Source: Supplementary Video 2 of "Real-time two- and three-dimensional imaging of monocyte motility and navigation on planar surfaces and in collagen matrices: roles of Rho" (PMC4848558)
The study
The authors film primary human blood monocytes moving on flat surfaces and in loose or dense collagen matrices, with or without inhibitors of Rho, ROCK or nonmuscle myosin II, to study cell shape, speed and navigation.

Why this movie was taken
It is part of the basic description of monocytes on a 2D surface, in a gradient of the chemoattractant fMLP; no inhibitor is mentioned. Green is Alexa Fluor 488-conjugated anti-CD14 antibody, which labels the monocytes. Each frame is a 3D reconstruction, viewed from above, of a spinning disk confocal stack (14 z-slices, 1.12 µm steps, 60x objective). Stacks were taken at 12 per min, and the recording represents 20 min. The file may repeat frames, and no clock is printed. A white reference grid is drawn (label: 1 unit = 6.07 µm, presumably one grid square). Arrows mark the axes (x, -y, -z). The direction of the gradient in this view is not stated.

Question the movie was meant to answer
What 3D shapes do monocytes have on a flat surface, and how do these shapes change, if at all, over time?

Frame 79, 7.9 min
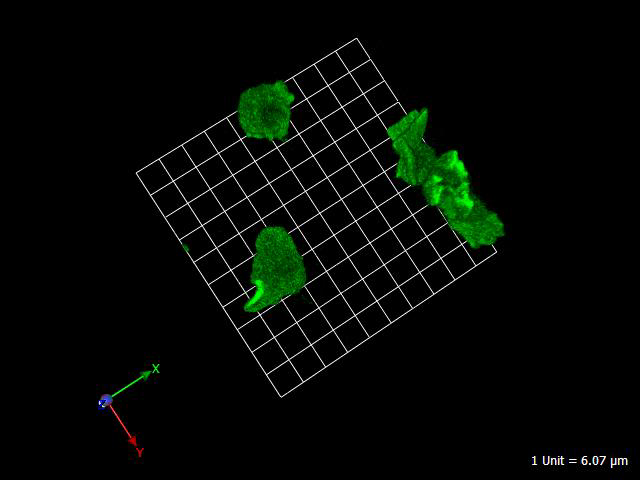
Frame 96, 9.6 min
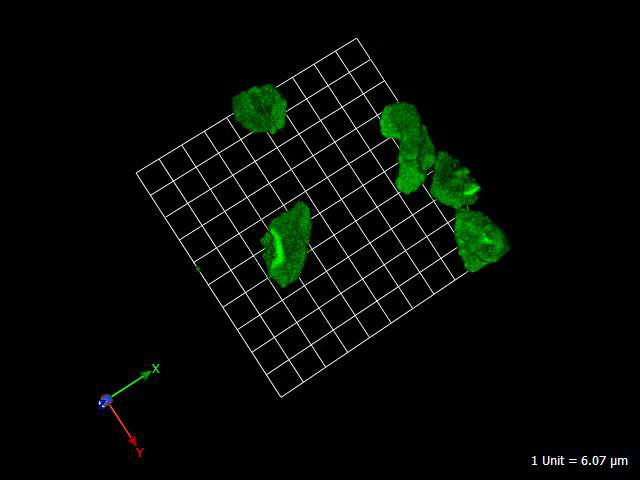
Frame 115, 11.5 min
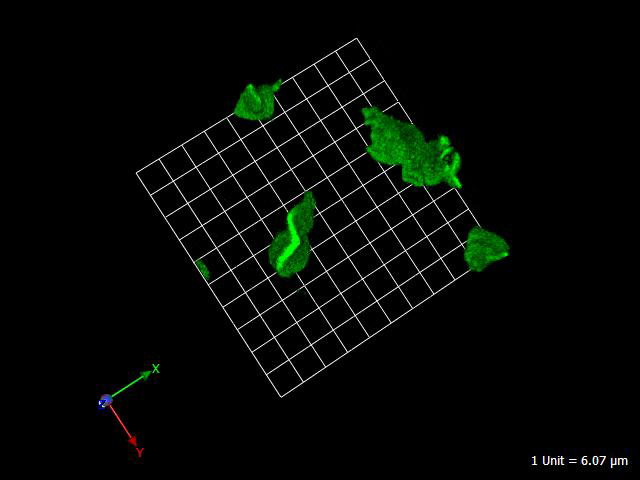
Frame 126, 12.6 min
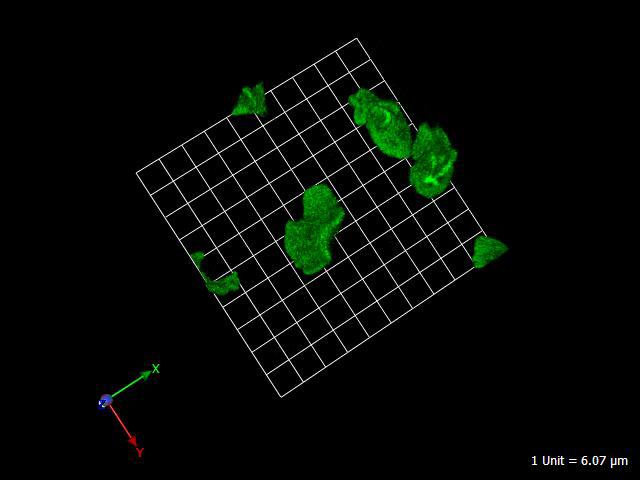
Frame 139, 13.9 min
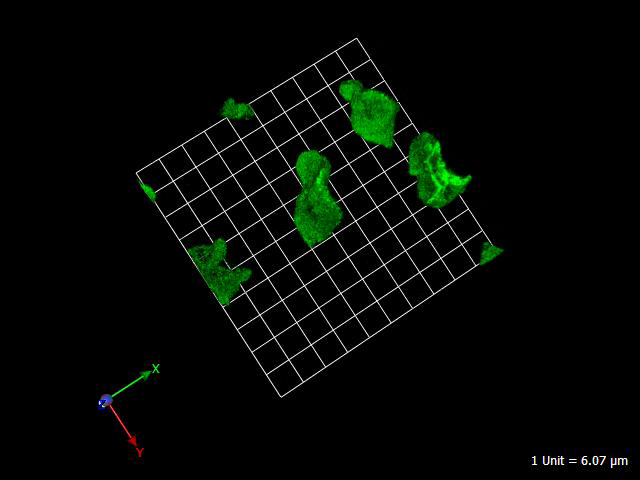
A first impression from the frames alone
Broad sheets appear to swing between lying flat and standing upright: crest grows as outline shrinks, and fades as it spreads. Seen: the pale cell is broad with edge crests at 10.5-10.8 min. It loses about a third of its outline by 10.9, carries one long crest at 11.4-11.9, then is broad and almost crest-free at 12.6. It is narrow with a crest at 13.1-13.6, and smooth and broad again at 18.3-19.2. The 14.8-15.4 min cell is an exception, staying broad while keeping a crest. Inference: the same lamella rises until seen edge-on, then settles. That would make the top-view outline a poor measure of spreading. Alternatives are contractile gathering of membrane or actin-driven fold turnover. Known: leukocyte-like cells can make free-standing sheets, but a reversible flat-to-upright exchange in migrating primary monocytes deserves direct proof.

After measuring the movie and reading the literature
Monocyte sheets tilt upright, as already reported
One migrating human monocyte repeatedly turned from broad to narrow as a bright ridge grew, which fits a thin sheet tipping on edge, a behaviour the source paper already describes, but a second cell in the movie did not show the same link.

The decisive test, a side view of the pale cell through time with its surface area, cannot be run on these rendered movies. What follows is therefore partly inference.

The observation is real for the cell named. In distinct frames, the pale cell loses 31% of its outline between 106 and 109, has its longest crest at 112-117 when narrowest, is broad and essentially crest-free at 126, narrows with a crest at 131-136, and is broad and smooth at 180-188. Outline and crest are inversely related over frames 76-189 (rho -0.51). The link is strong in the first half at every threshold tried, and weak in the second. It is not general: in the upper-left cell a long crest comes and goes while the outline hardly changes. That is 1 of 2 isolated cells.

Videos 3 and 4 show other cells from above and obliquely at the same times. One cell halves its top outline and regains it. When it is comma-shaped at frames 38-42, the oblique view shows a broad standing sheet with a bright rim. This is direct evidence of an upright sheet, but for 1 of 4 narrow episodes. In the other three the oblique view is narrow or curled too, which could be folding or a sheet edge-on to both views. Fig. 3B gives one oblique view of the pale cell, with its crest on a raised curved fold.

I conclude that tilting probably contributes strongly to the pale cell's changes, together with folding and resorption. The cause is untested. 'Lying flat' is too strong, because the authors report that typically only the cell body and lower sheet edges touch the surface.

Similar broad-to-comma changes occur in a Y-27632-treated cell in loose collagen, so in that one cell they did not need full ROCK activity. Sampled frames in dense collagen show mainly elongated or branched cells.

The idea is not new. The Discussion says that fan-like cells carry sheets tilted from the x-y plane and comma-shaped cells carry sheets rotated towards an orthogonal plane, and warns that projections mislead. Fig. 2 measures shape only in projection, and Fig. 6 shows similar sheets in loose collagen. Neutrophil-like cells have comparable free-standing sheets.

A practical warning: 74 distinct stacks at 12 per minute span about 6.1 min, not 20. The 55-s comma and 75-s fan of Fig. 3C fall near frames 38 and 52 of video 3, as 5-s stacks predict. The supplied minutes are probably about 3.3-fold too long.

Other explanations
1. Folding, contraction or resorption rather than rigid tilting: about 22% as the main cause in the pale cell, and a likely contributor. For: 3 of 4 S4 episodes narrow in both views, shrinking without a crest at 158-164, 'resorbed' in the abstract. Against: the 38-42 episode and Fig. 3C.
2. Low antibody-clustered patches or rendering artefact: about 3%. For: antibody label, saturated crest pixels. Against: the crest is a raised fold in Fig. 3B, and the outline itself changes.
3. Turnover of separate actin-driven folds: it overlaps 1 and 2 above as a mechanism and is untested, because there is no actin marker. The upper-left cell, whose crest comes and goes at constant area, fits it well.
4. Drift, repeated frames or bleaching: rejected for the shape change. The grid is fixed, repeats are exact and were removed, and the change reverses.

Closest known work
PMC4848558 (opened; source): same cell and same claim of tilting sheets; left over here are only the per-frame numbers and the counter-example cell.
PMC5614560 (opened in passages): free-standing lamellar sheets and rosettes in HL-60 cells on glass and in collagen, not easily identified in 2D projections. Different cell type; I saw no passage on reversible tilting.
PMC8042924 (not opened; search abstract): Rac1-driven lamellar ruffles in an induced setting.
PMC3212573 (not opened; search abstract): amoeboid walking, gliding and swimming.

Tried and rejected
Surface conservation from integrated brightness: rejected, because rendered brightness simply follows area (rho 0.94). Periodicity: autocorrelation of area reaches zero by 3 distinct steps, with no convincing rhythm. Sheet area in S4: not measurable because the sheet merges with the upper cell, so oblique evidence is by eye. Generalising the link to a second cell: failed. Generalising the oblique proof to all narrow episodes: failed, 1 of 4. S9 and S13 were judged by eye from 8 frames each.

